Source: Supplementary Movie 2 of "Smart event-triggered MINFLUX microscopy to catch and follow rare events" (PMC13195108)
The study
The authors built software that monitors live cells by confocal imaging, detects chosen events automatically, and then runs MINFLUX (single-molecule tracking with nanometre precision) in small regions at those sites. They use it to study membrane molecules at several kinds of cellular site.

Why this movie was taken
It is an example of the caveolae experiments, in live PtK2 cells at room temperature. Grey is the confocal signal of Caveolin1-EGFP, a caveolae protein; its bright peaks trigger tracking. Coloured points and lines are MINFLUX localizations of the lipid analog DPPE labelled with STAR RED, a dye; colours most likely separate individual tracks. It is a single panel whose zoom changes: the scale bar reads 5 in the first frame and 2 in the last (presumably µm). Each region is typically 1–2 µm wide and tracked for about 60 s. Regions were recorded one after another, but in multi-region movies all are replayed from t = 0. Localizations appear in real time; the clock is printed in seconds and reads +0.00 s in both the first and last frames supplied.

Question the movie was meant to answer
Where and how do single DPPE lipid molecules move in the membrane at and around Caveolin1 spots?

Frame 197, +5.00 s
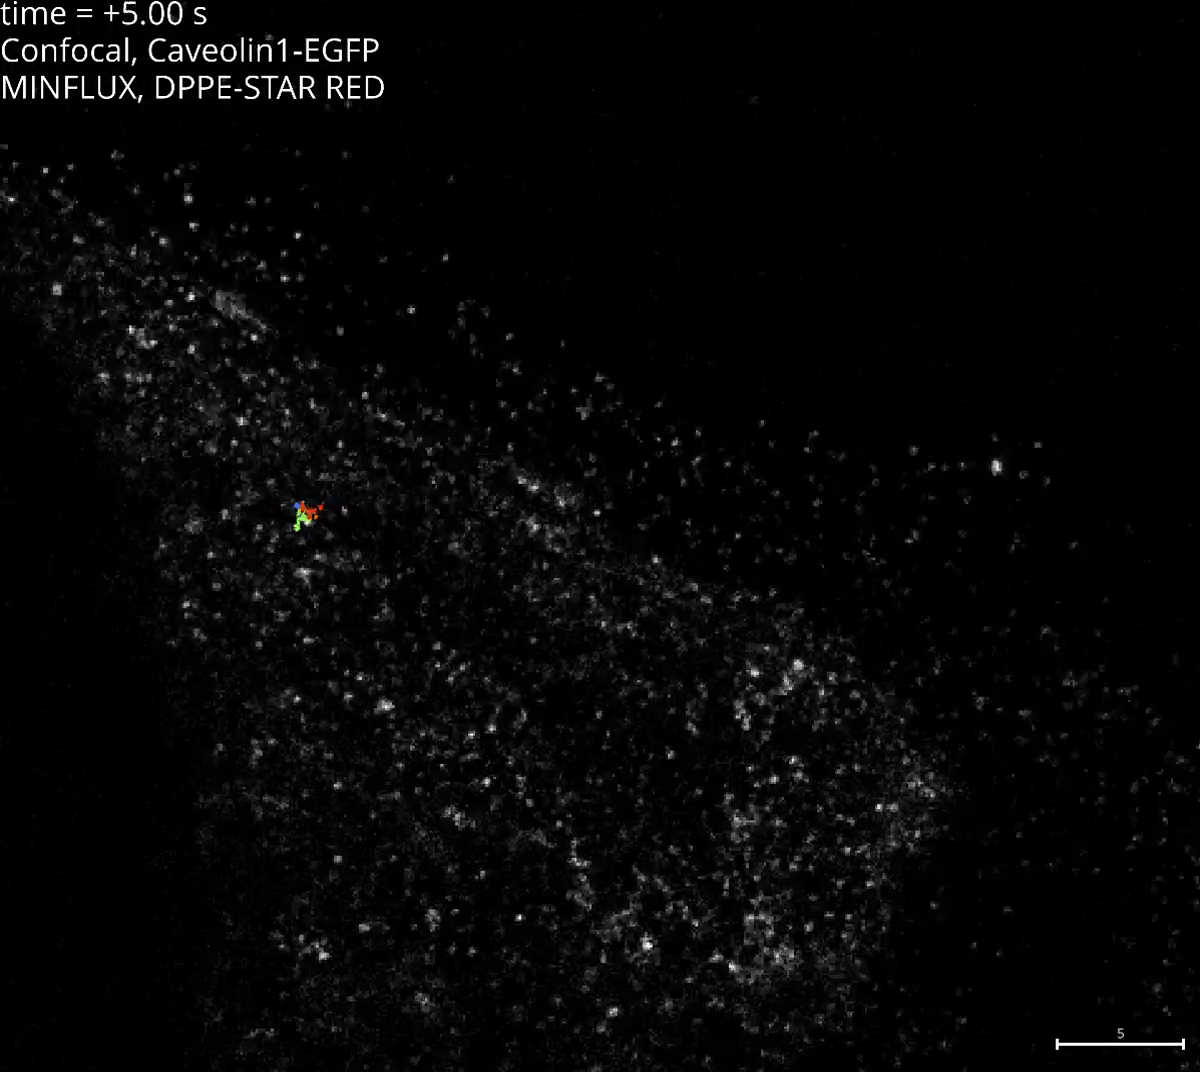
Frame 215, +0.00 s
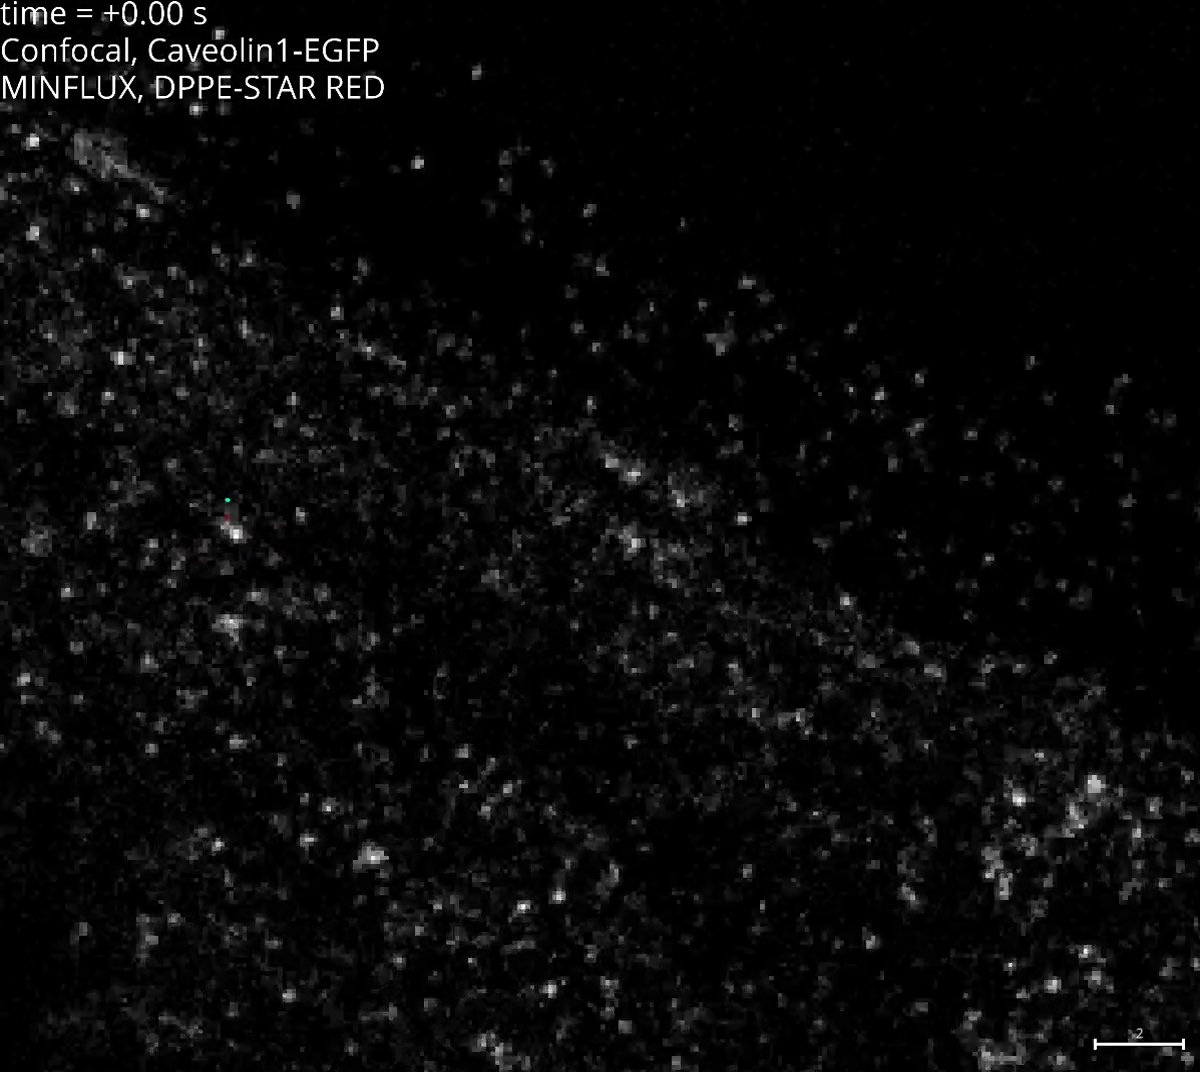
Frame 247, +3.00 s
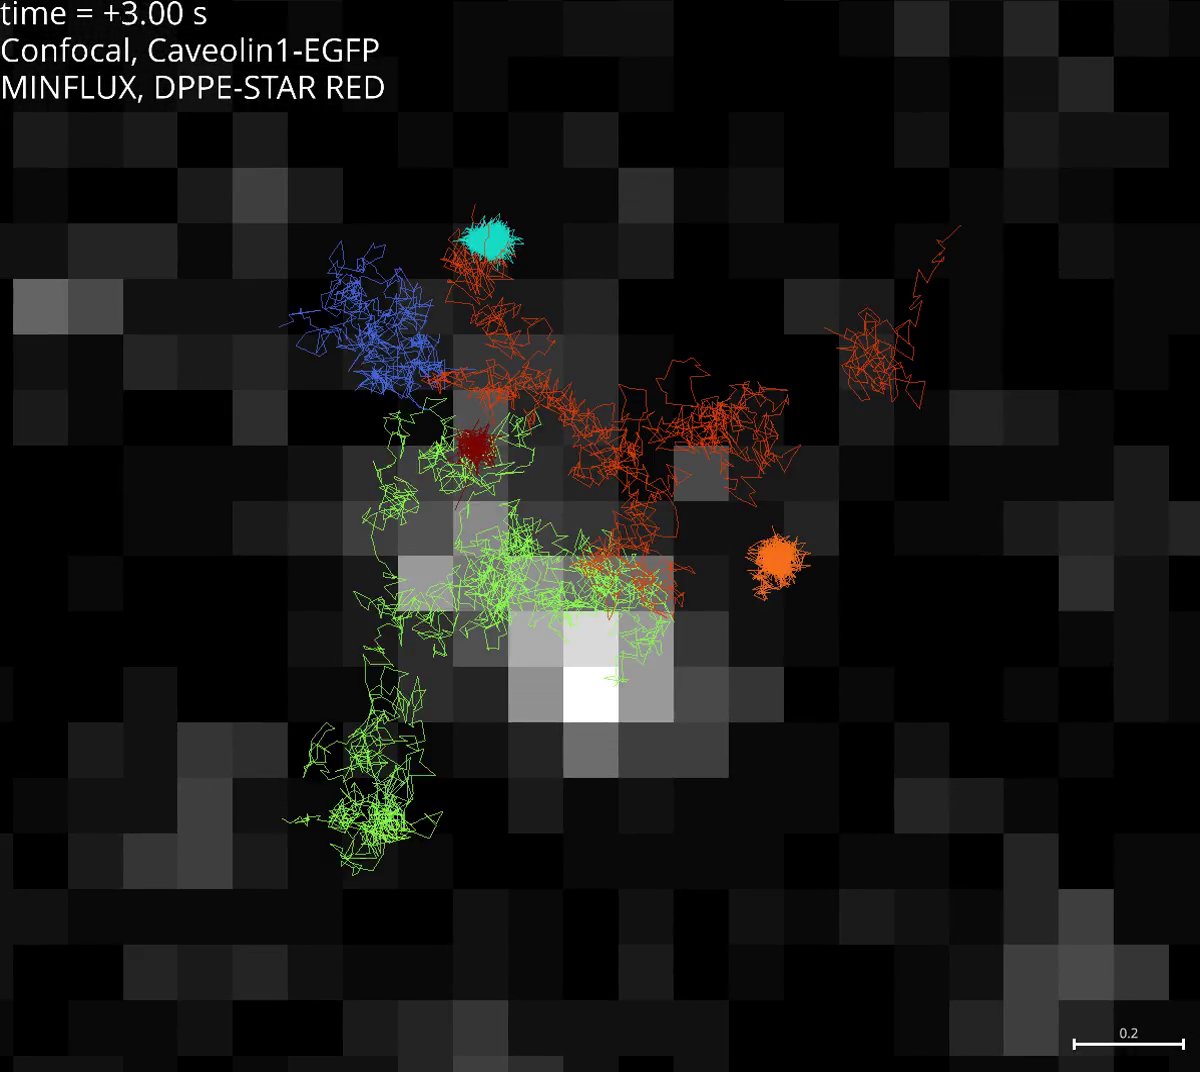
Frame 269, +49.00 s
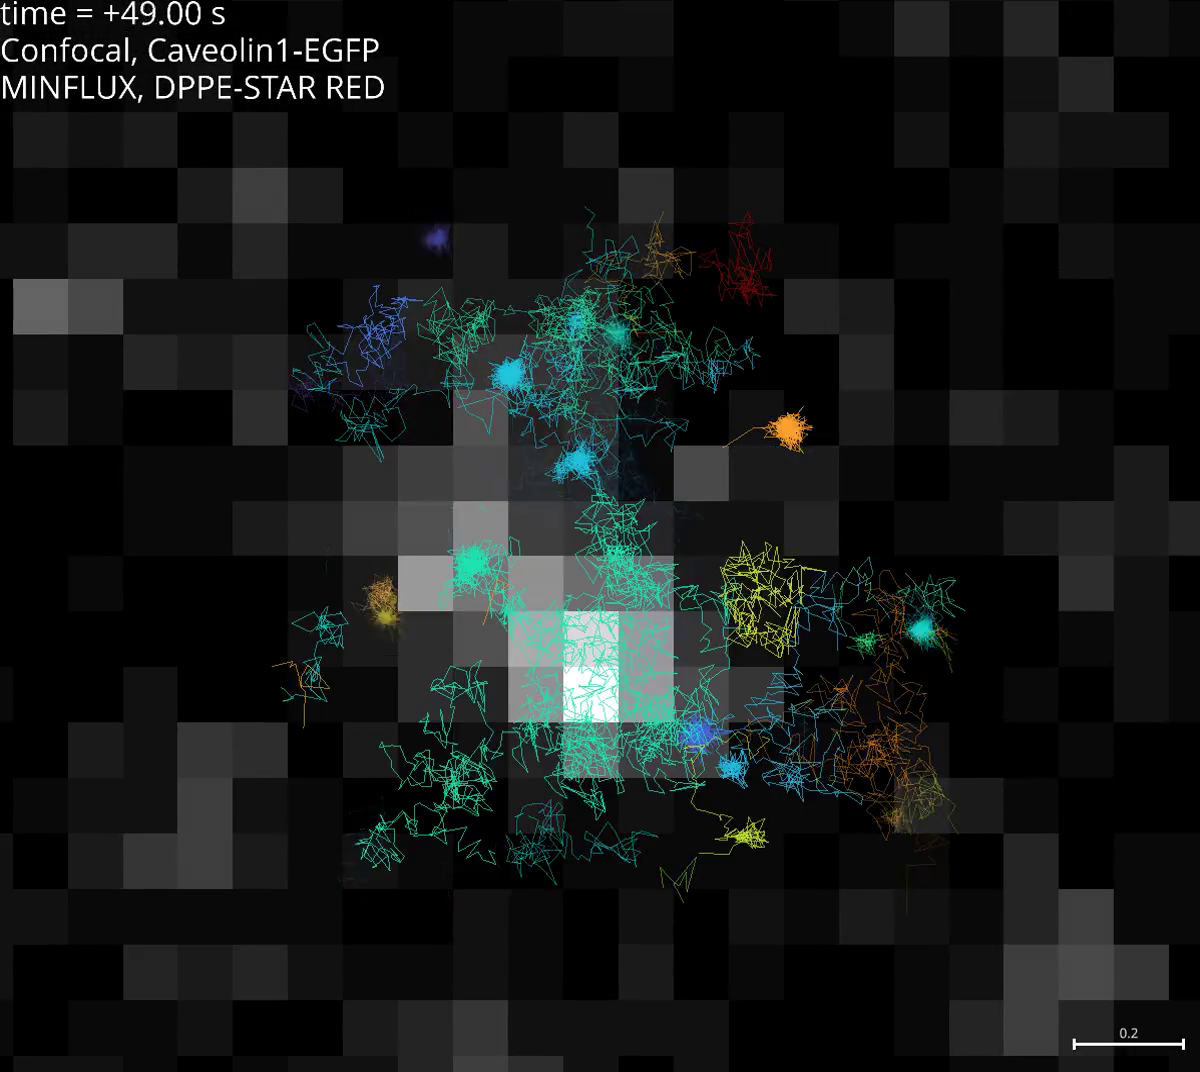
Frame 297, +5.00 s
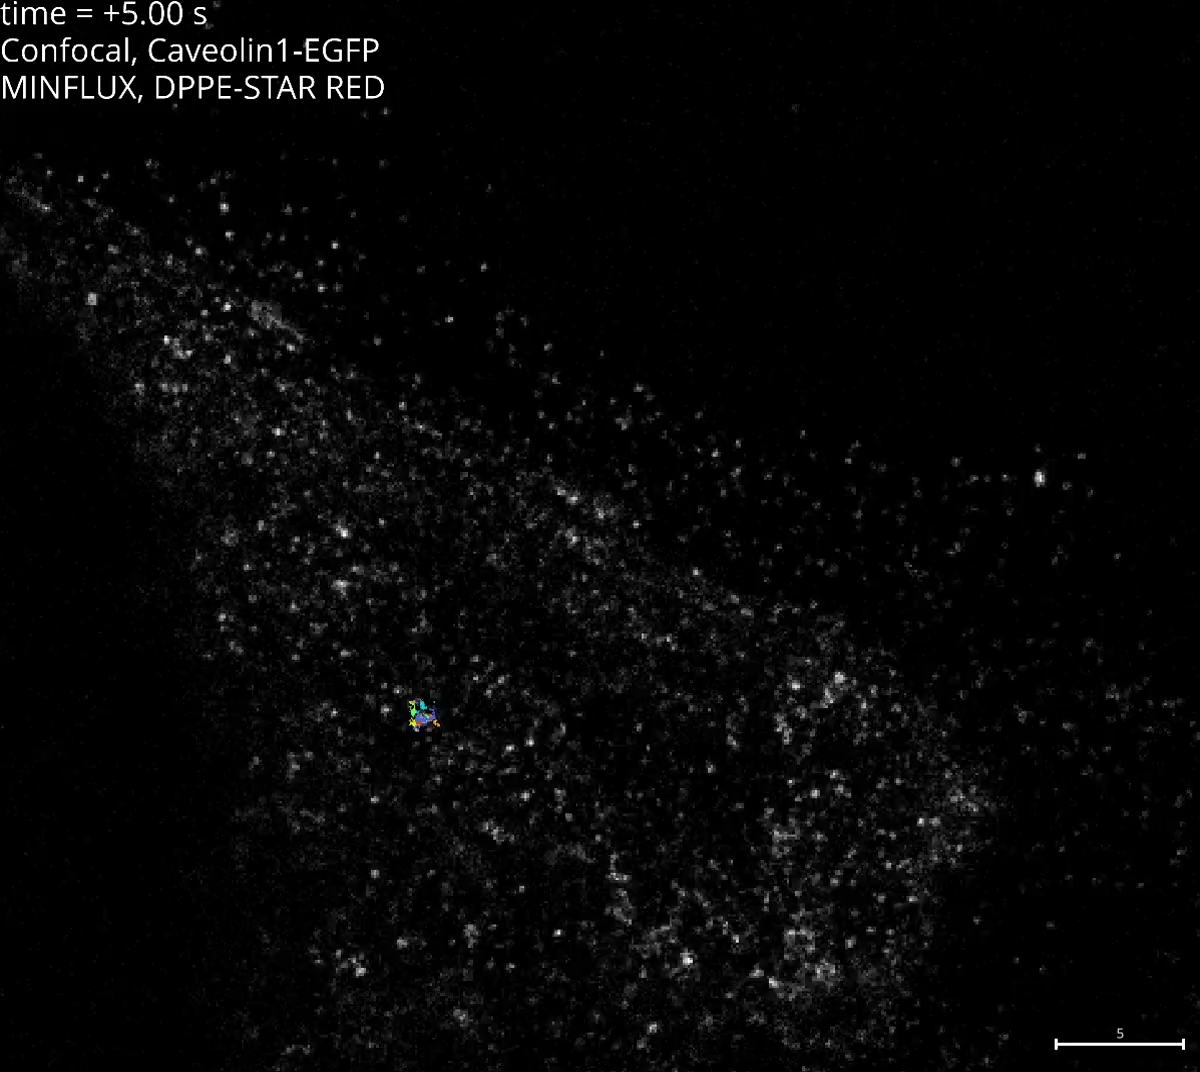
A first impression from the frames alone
A wandering DPPE path is followed by a similarly coloured knot at its far end, giving a rare ordered case of travel before arrest. By 3 s a path runs along the caveolin arm, passes a narrow stretch and ends in a loose cloud with no dense knot at its outer fringe. By 15 s a tight knot of matching hue has appeared on that fringe. Elsewhere the drawing hides the order, but here wandering clearly precedes the knot. If it is one track, a mobile lipid was captured on membrane with almost no caveolin signal, which argues against dye that was stuck from the start and against a bright caveola as the trap. Two lipids with similar colours remain possible.

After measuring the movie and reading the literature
Same-coloured lipid knot after a pause
In one place a tight knot of lipid positions appears beside an earlier wandering path of the same colour, but nothing new was drawn for about two seconds in between, so the movie does not show that one lipid travelled and then stopped.

The test that would settle this, the track numbers and times, cannot be run: the movie does not carry them. What can be said rests on one event, at one of eight sites.

MINFLUX follows one fluorescent lipid at a time, usually for well under a second, then looks for another. Many molecules share one picture, and a path beside a dense knot need not be one lipid that moved and stopped.

The description holds. At the third site a green path covers part of the Caveolin1 arm at 1 s and ends by 3 s in a loose cloud. A dense green knot then appears on its fringe, 520 nm from the Caveolin1 peak and on nearly dark membrane. It is there by 8 s, earlier than the 15 s quoted. Drift and zoom do not explain it, and the cloud fades first, so the order of drawing is real.

The reading as one captured molecule is not supported. From 3 s to 5 s essentially nothing new was drawn, while the clock advanced and older lines dimmed. A representative dataset gives tracks of 62 ± 111 ms and a median of 153 µs between localisations. A gap of two seconds was the first reader's own kind of refutation. Hidden localisations or a faulty time axis in the viewer were not tested.

Colour is a weak label. Near-identical green recurs about 1.3 µm away and in a second knot by 19 s. Across eight sites, well-separated knots share a hue in 44% of same-interval pairs and 8% of others, so hue partly reflects recording time.

Several measurements favour the first reader. Cloud and knot match in hue more exactly than the later greens do. A branch of the old path had come within about 16 nm of the knot. Same-hue paths precede 33 of 191 late knots against 12 expected by position, and 11 of 33 against 2 at site 2. Those nulls are imperfect, but some cases may be one molecule, perhaps lost and found again. In the sphingomyelin movie it was 4 of 29, against 5 expected.

Equally, a dye already stuck there may simply have been sampled later, so the order does not argue against stuck dye. What made the knot is untested.

The source paper already reports confined DPPE segments away from the caveola centre and removes stuck tracks of unknown source; others describe such blobs in MINFLUX. Some supplementary figures stayed unopened. What is left is an order seen once, unproven as one molecule's history.

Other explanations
(a) One molecule was lost for about 2 s, found again after it had stopped, and given a new track number. For: nearby branch, equal hue and the local same-hue excess. Against: 2 s lets a lipid diffuse far. Not testable here. About 12%.
(b) One continuous track, wander then arrest (first reader). For: equal hue and the branch. Against: the empty 3-5 s interval, unless the viewer hides localisations or its time axis is wrong; neither was tested. About 5%.
(c) The knot's own track includes a mobile stretch: new lines below the knot and a streak to px (287,873), about 180 nm away. The pieces join only through lines already drawn, so membership and order are unknown. About 35%, compatible with separate tracks.
(d) Drift or zoom: background shift 0, median frame difference 0. Excluded.
(e) A dye already stuck there and sampled later. Fully compatible, because MINFLUX measures one fluorophore at a time (source abstract).

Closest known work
Nearest: PMC13195108, the source paper (opened). Same probe, cells and kind of site; reports DPPE confined segments away from the caveola centre and unexplained stuck tracks. Left as new: only this particular order at one spot, not shown to be one molecule.
- PMC10704905 Blob-B-Gone (opened): immobile markers make dense round blobs in MINFLUX and are tracked repeatedly more often than mobile ones. Same appearance; beads and model membranes.
- PMC12241495 (opened): MINFLUX of STAR RED cholesterol; about 20% completely immobile tracks excluded, confined sojourns within mobile tracks. Different lipid and cell.
- PMC12597221 (opened): a gold-tagged PE analogue in PtK2, compartments of 100-110 nm held 8-10 ms. Different label, short pauses.
- PMC4484492 (opened): DPPE compartmentalised by Arp2/3 actin, PtK2 included. STED-FCS, no single trajectories.
- PMC5390782 (opened): mobile and immobile DPPE trajectories side by side.

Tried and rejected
- Needed but not possible: track identity and timestamps, change-point analysis, and clathrin or actin images. None are in the movie.
- Combined script returned nothing (probably timed out); split and rerun.
- Rarity: not supported. 34 of 191 late knots have a same-hue path nearby. Hue shuffling ignores the hue-time link and the position null includes empty membrane, so neither gives a clean p value.
- The knot detector was not validated and its counts depend on settings: sites 1 and 2 gave 22 and 28 knots with one version, 20 and 35 with another. It also called a dense patch of the cloud a knot at frame 247.
- Knot totals (208 DPPE, 35 SM) come from different cells and labelling; no biological claim is made.
- Drift and zoom change excluded for this interval.
- Only every second frame was decoded, so knot onset is bounded to 5-8 s.

